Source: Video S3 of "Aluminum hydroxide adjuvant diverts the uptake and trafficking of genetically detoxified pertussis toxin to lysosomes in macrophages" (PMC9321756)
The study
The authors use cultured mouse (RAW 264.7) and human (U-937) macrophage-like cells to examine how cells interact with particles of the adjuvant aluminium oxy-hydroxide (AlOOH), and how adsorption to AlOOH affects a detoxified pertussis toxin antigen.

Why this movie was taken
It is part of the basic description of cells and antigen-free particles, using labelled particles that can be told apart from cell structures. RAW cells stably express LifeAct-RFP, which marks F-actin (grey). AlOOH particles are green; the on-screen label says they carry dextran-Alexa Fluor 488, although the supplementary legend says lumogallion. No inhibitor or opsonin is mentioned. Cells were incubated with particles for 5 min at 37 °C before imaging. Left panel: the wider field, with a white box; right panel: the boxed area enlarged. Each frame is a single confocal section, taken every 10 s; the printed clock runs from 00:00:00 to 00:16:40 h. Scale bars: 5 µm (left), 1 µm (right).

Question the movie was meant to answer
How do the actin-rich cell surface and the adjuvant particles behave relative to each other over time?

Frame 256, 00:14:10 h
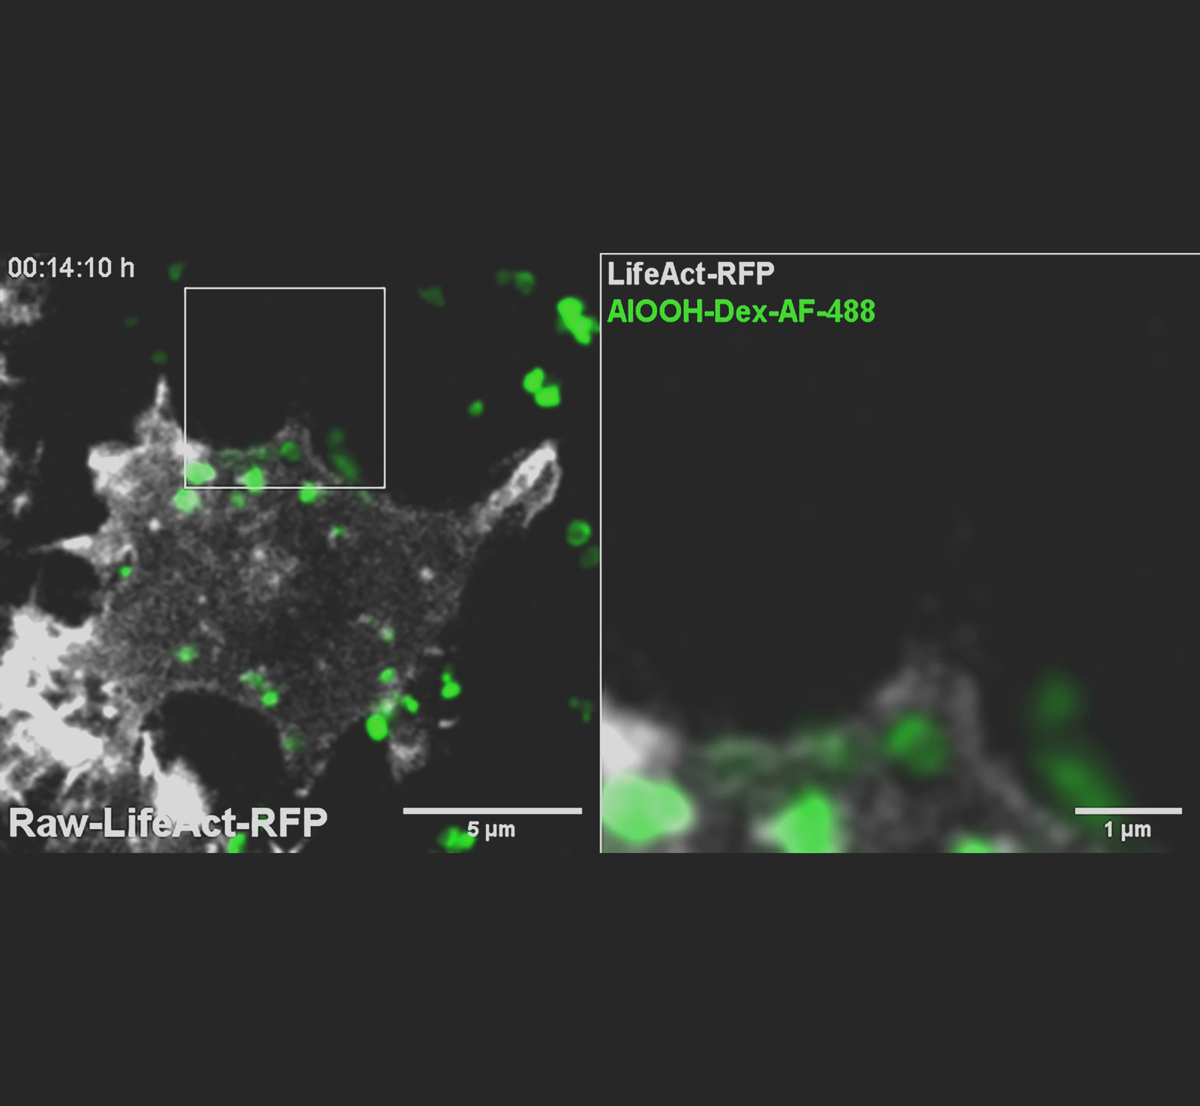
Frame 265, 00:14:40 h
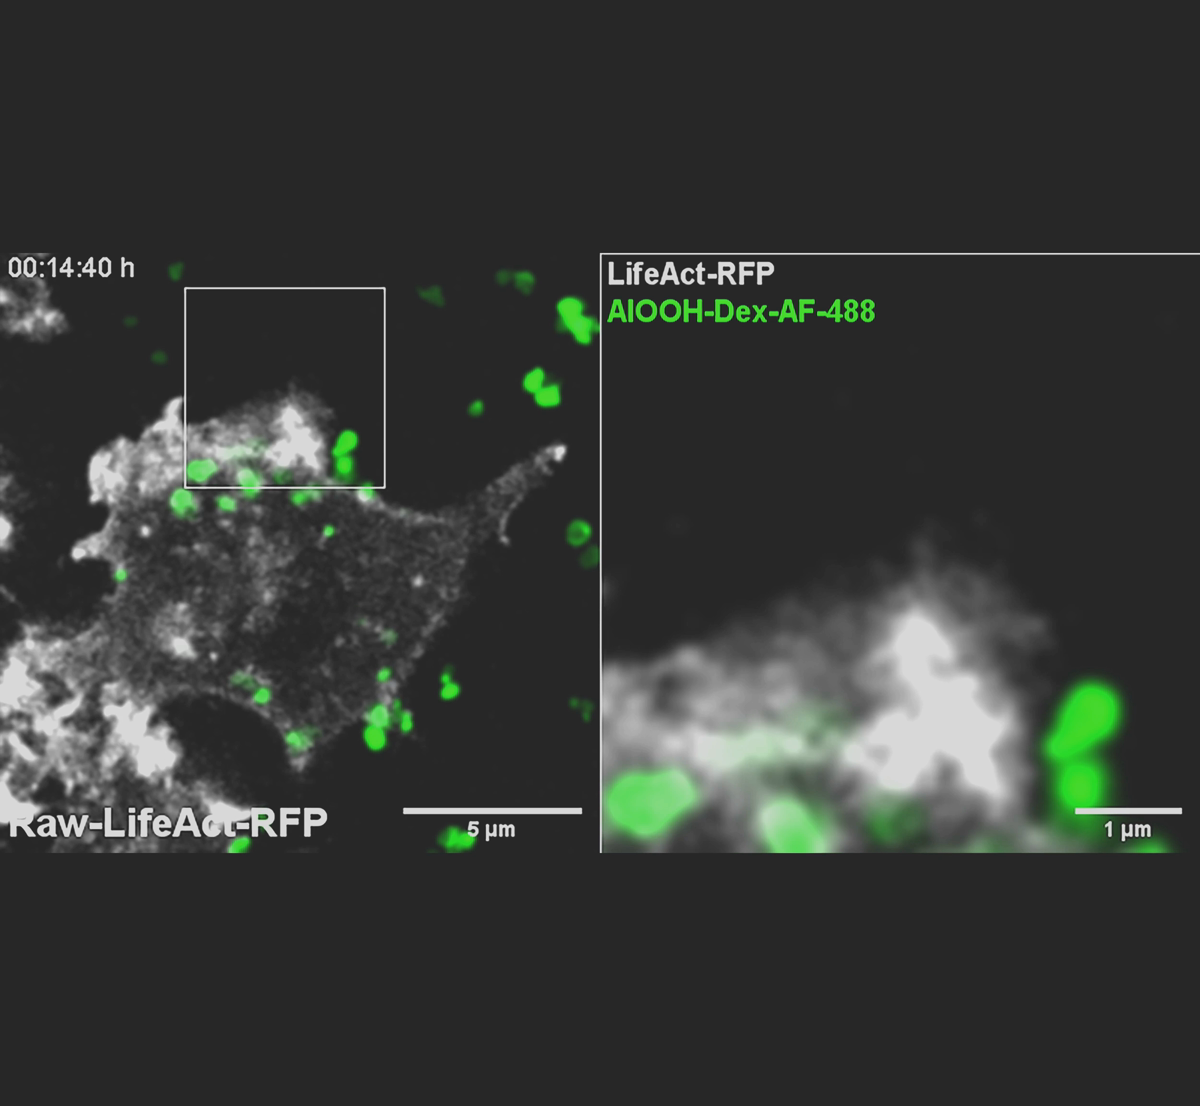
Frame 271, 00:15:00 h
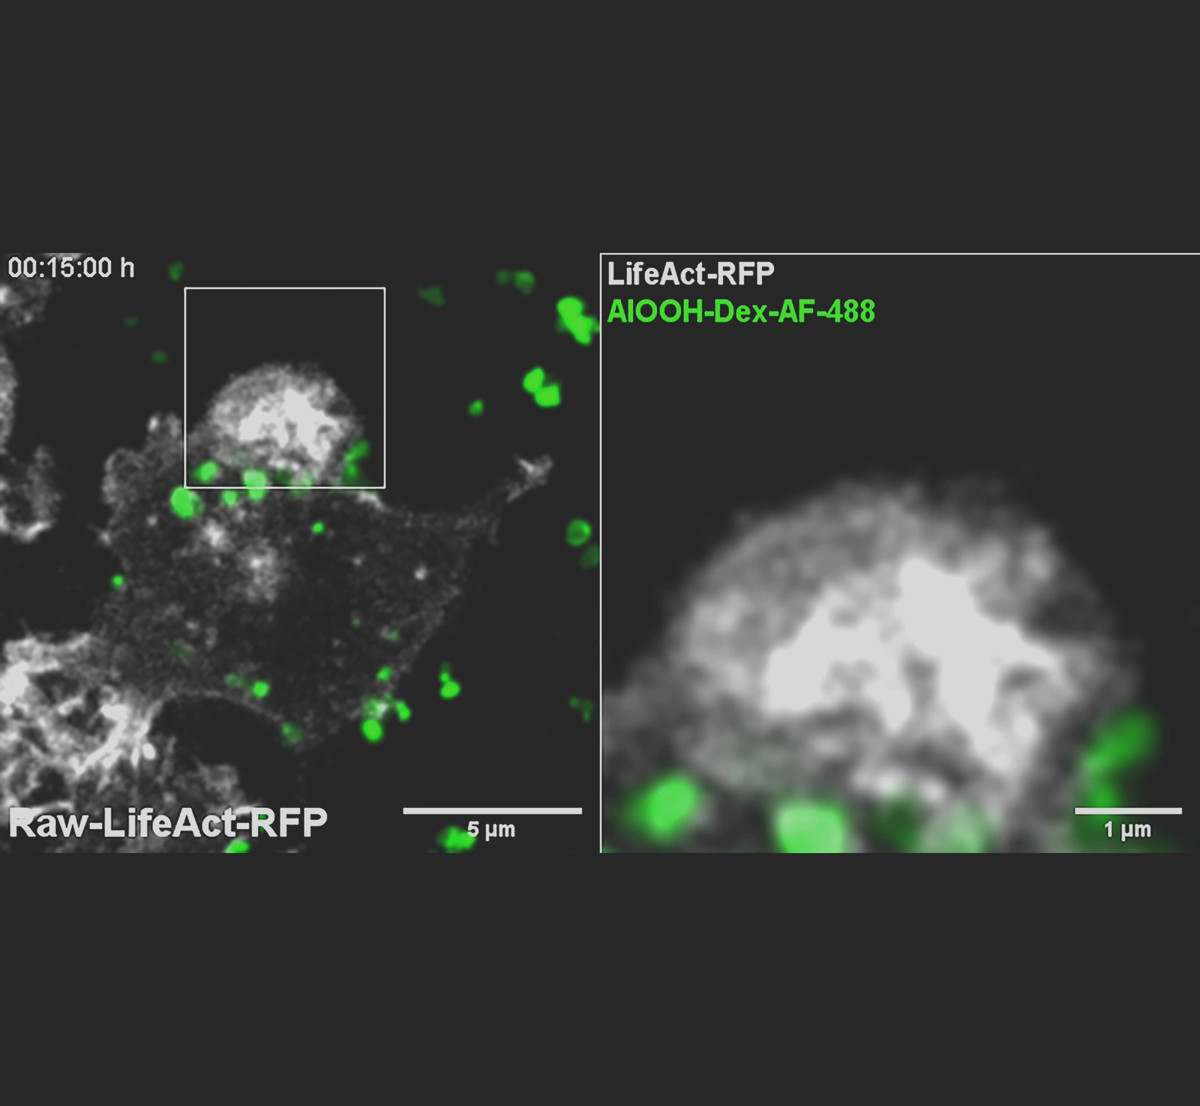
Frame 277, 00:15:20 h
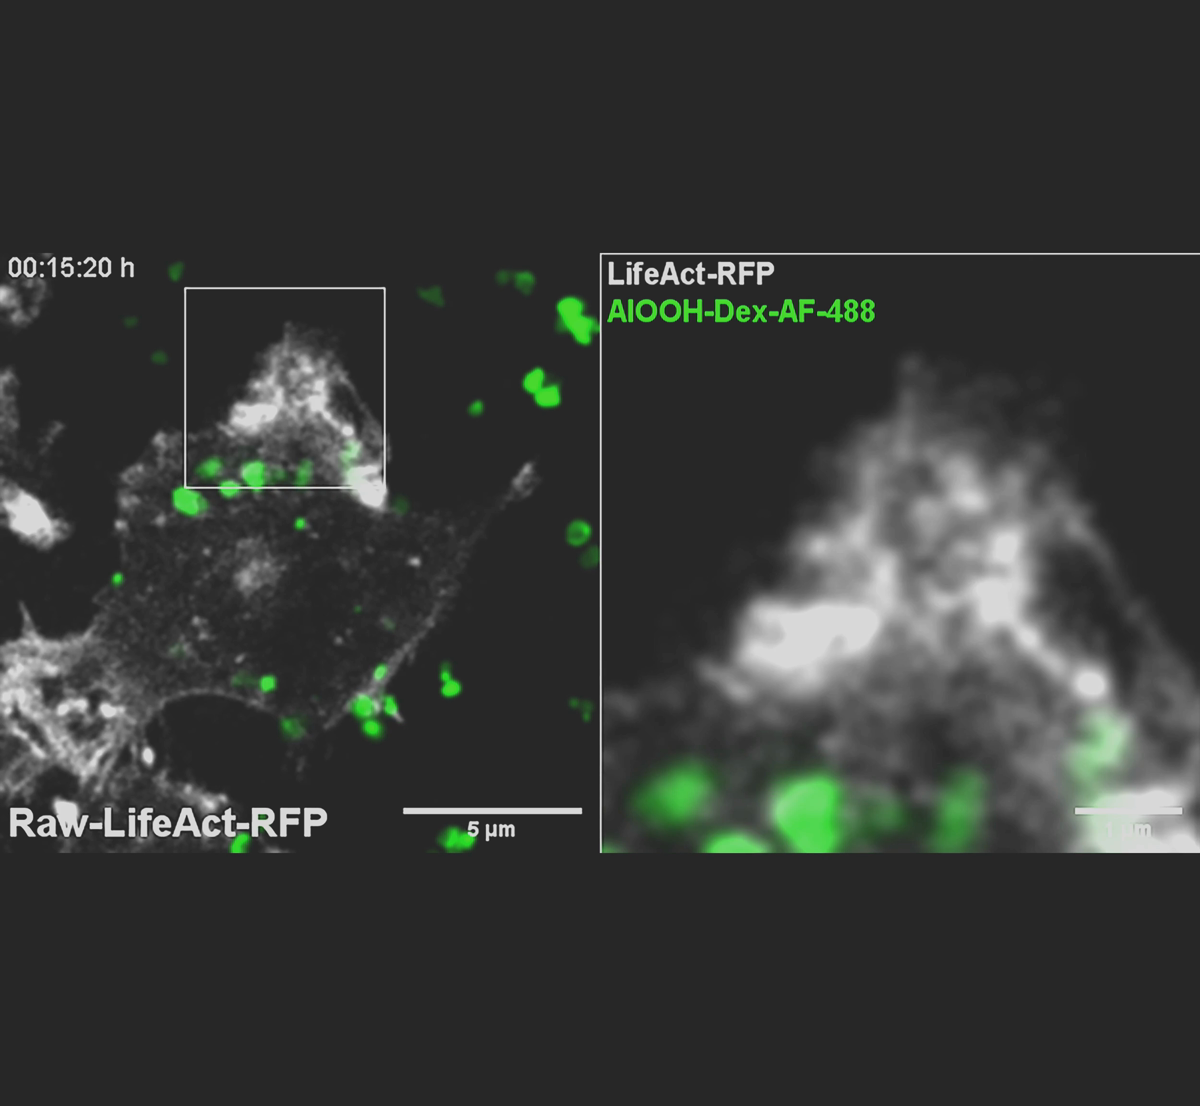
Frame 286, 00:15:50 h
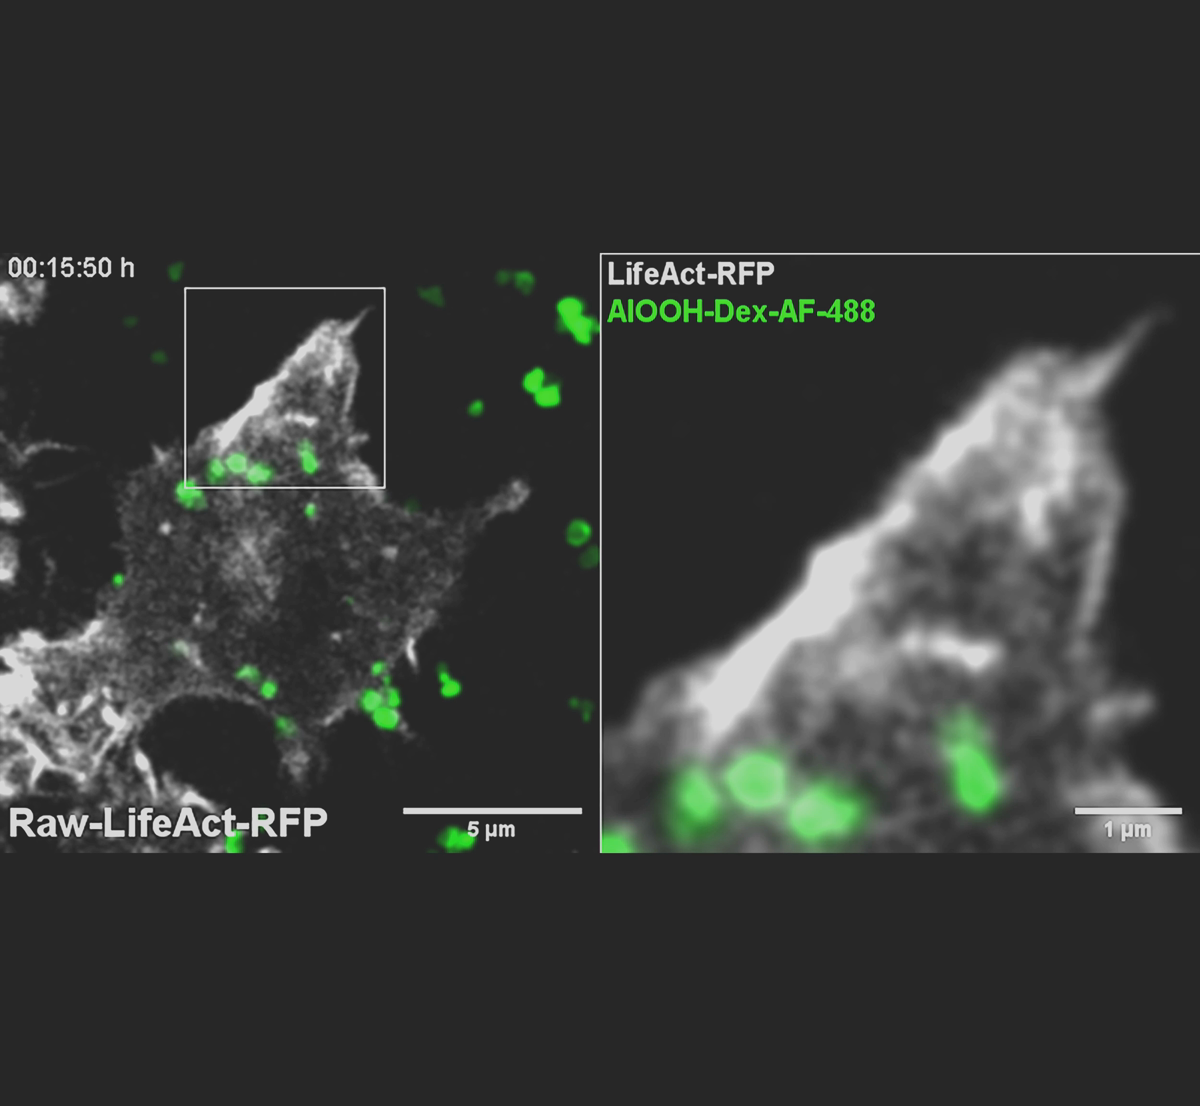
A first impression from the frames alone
The same stretch of cell edge protrudes again, as far as before, after its particle targets have gone. Seen: the larger and smaller particles have both been carried to the cell margin by about 14:10, so nothing labelled remains in the outer part of the boxed area. The same sector then builds one of its largest ruffles (14:40-15:00) and a peak that reaches about as far out as the old particle sites (15:40-16:10). Inference: this is an accidental within-movie control. It weakens the explanation I favoured in the summary, that a residual tether or particle-specific signal guided the earlier returns. It favours an intrinsic hot spot: a persistent Rac/WAVE domain, a local membrane store or an adhesion pattern. Particles already at the base, or the third aggregate beside the flank, could still stimulate this sector.

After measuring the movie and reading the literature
Macrophage edge ruffles again after eating its targets
In one macrophage, the edge that had just pulled in two adjuvant particles pushed out once more, as a large ruffle, with no labelled particle left further out but others beside and beneath it; this fits the constant ruffling known in macrophages, though the nearby particles may have helped.

What cannot be tested comes first: there is no particle-free cell, and only 1 late event in 1 cell. The cause of the late ruffle is therefore open.

The event itself is real. By 14:00-14:10 both particles that the cell had been working on had reached its margin, and a check sensitive enough to see the dimmer one finds no label in the outer box from 14:00 on. Actin-positive area was then 0.77 µm². Within 90 s it became the largest of the movie, 10.7 µm², and its tip passed the old particle sites by 1.0-1.7 µm. Only a thin filopodium at 8:10-8:40 had gone further.

It is a weaker control than the first reader hoped. A third aggregate lay at the flank from about 13:30 and was covered by this same ruffle at 15:10-15:20. Other particles lay at the base, and at 14:20 a tuft of actin rose over the particle that had just come in. The event argues against a signal or tether at the old outer sites, but not against stimulation by nearby or ingested particles.

Is the boxed edge an intrinsic hot spot? It is part of a wide active flank, from about 80° to 155°. Episodes are as frequent outside the box (5-6 per sector) as in it (4-5), and before 14:10 rim actin at a particle-poor sector, 140°, equals that in the box. The ranking of sectors persists between halves of the movie (rho 0.81-0.82). The late ruffle partly spread in from the left shoulder. The first ruffle began before contact with the outer particle.

Two measurements go the other way. Rim actin in this cell correlates with particles already inside (rho 0.74), and after 14:10 activity rose only in the particle-rich sectors at 80-110°. Active edges that eat more would give the first; ingested particles that stimulate ruffling would give both.

The one other RAW LifeAct cell, S5, also keeps its ranking of sectors for over an hour (rho 0.69-0.89), without a clear link to particles (-0.11 to 0.31). A clockwise bias in ruffle travel did not repeat there.

The simplest reading, about 60%, is constitutive ruffling on a persistently active side of the cell. The source paper describes continuous ruffling areas, though its Fig 3a stops just before this event. Repeated macropinosome formation from one ruffling area is published, as is ruffling without a stimulus. A Rac/WAVE domain, a membrane store or an adhesion pattern is untested. Interest is low.

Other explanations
Probabilities for the cause: main explanation 60%; 1 and 2 together about 32%; 3 under 4%; 4 under 4%. 5 is about the route and can hold with any of them.
1. Third aggregate at the flank (about 12%). For: beside the flank and covered at 15:10-15:20. Against: ruffling began at the left shoulder and the peak grew away from it; LifeAct on it was at background from 13:50 to 15:00.
2. Particles just ingested or at the base (about 20%). For: tuft over the new particle at 14:20; rho 0.74 with inside particles, and the late rise limited to particle-rich sectors. Against: the left shoulder was already ruffling; the equally active 140° sector holds few particles; no such link in S5.
3. Tether or signal at the old outer sites. Against: nothing labelled remains there and the tip overshoots both sites. Unlabelled or out-of-plane material cannot be excluded.
4. Artefact. Against: no duplicate time points and a more than tenfold change in area. A dorsal ruffle entering the single section is possible at 14:40-15:00; the later triangular lamella looks continuous with the edge.
5. Sideways spread from the left shoulder. For: the bright-actin centroid moves from 136° (14:10-14:20) to 98° (15:10). A general clockwise bias (p=0.014) did not repeat in S5 and is not claimed.

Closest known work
Nearest: PMC8355319 (opened at passages). Lattice light-sheet of macrophages including RAW 264.7: areas rich in ruffling have raised PI3K activity and produce many macropinosomes; 'frequently, a single ruffle area produced multiple macropinosomes'; early ruffles expand laterally. Same: repeated ruffling from one area, lateral spread. Differs: no adjuvant particles and no loss of a target.
PMC9321756 (source, opened at passages): continuous ruffling in particular areas of these cells; the late event is not shown in the figures opened.
PMC4823870 (opened at passages): unstimulated macrophages ruffle constitutively through calcium-sensing receptors, with PIP3 at ruffling sites. Differs: no persistence by sector.
Abstracts only: PMC5481797 and PMC12111861 (propagating actin fronts); PMC8203412 (photoactivated Rac1 makes local ruffles in RAW264).
Left as new: one example with particles tracked away beforehand; no new principle.

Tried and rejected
Perimeter segmentation failed in a check and was corrupted by the drawn white box; fixed in a check. The lower-left perimeter was left out (neighbouring cells, caption); edge radius at 120-150° may include contact with a neighbour. Clockwise travel: p=0.014 in the main movie, absent in S5 (-0.09, null SD 0.11). The crude sector measure found no link to inside particles (rho 0.32), but the rim measure found one (rho 0.74), so 'independent of particles' is not claimed for the main movie. S5's active flank (70-180°, 5 of 15 sectors kept) was chosen after seeing the kymograph; its share of bright actin was 60, 66, 47 and 45% against 33% expected from sector count, falling later. By the rim measure the flank stays above the rest in all four quarters, but modestly (75/52, 67/45, 63/51, 67/55). The first S5 script ran out of memory.

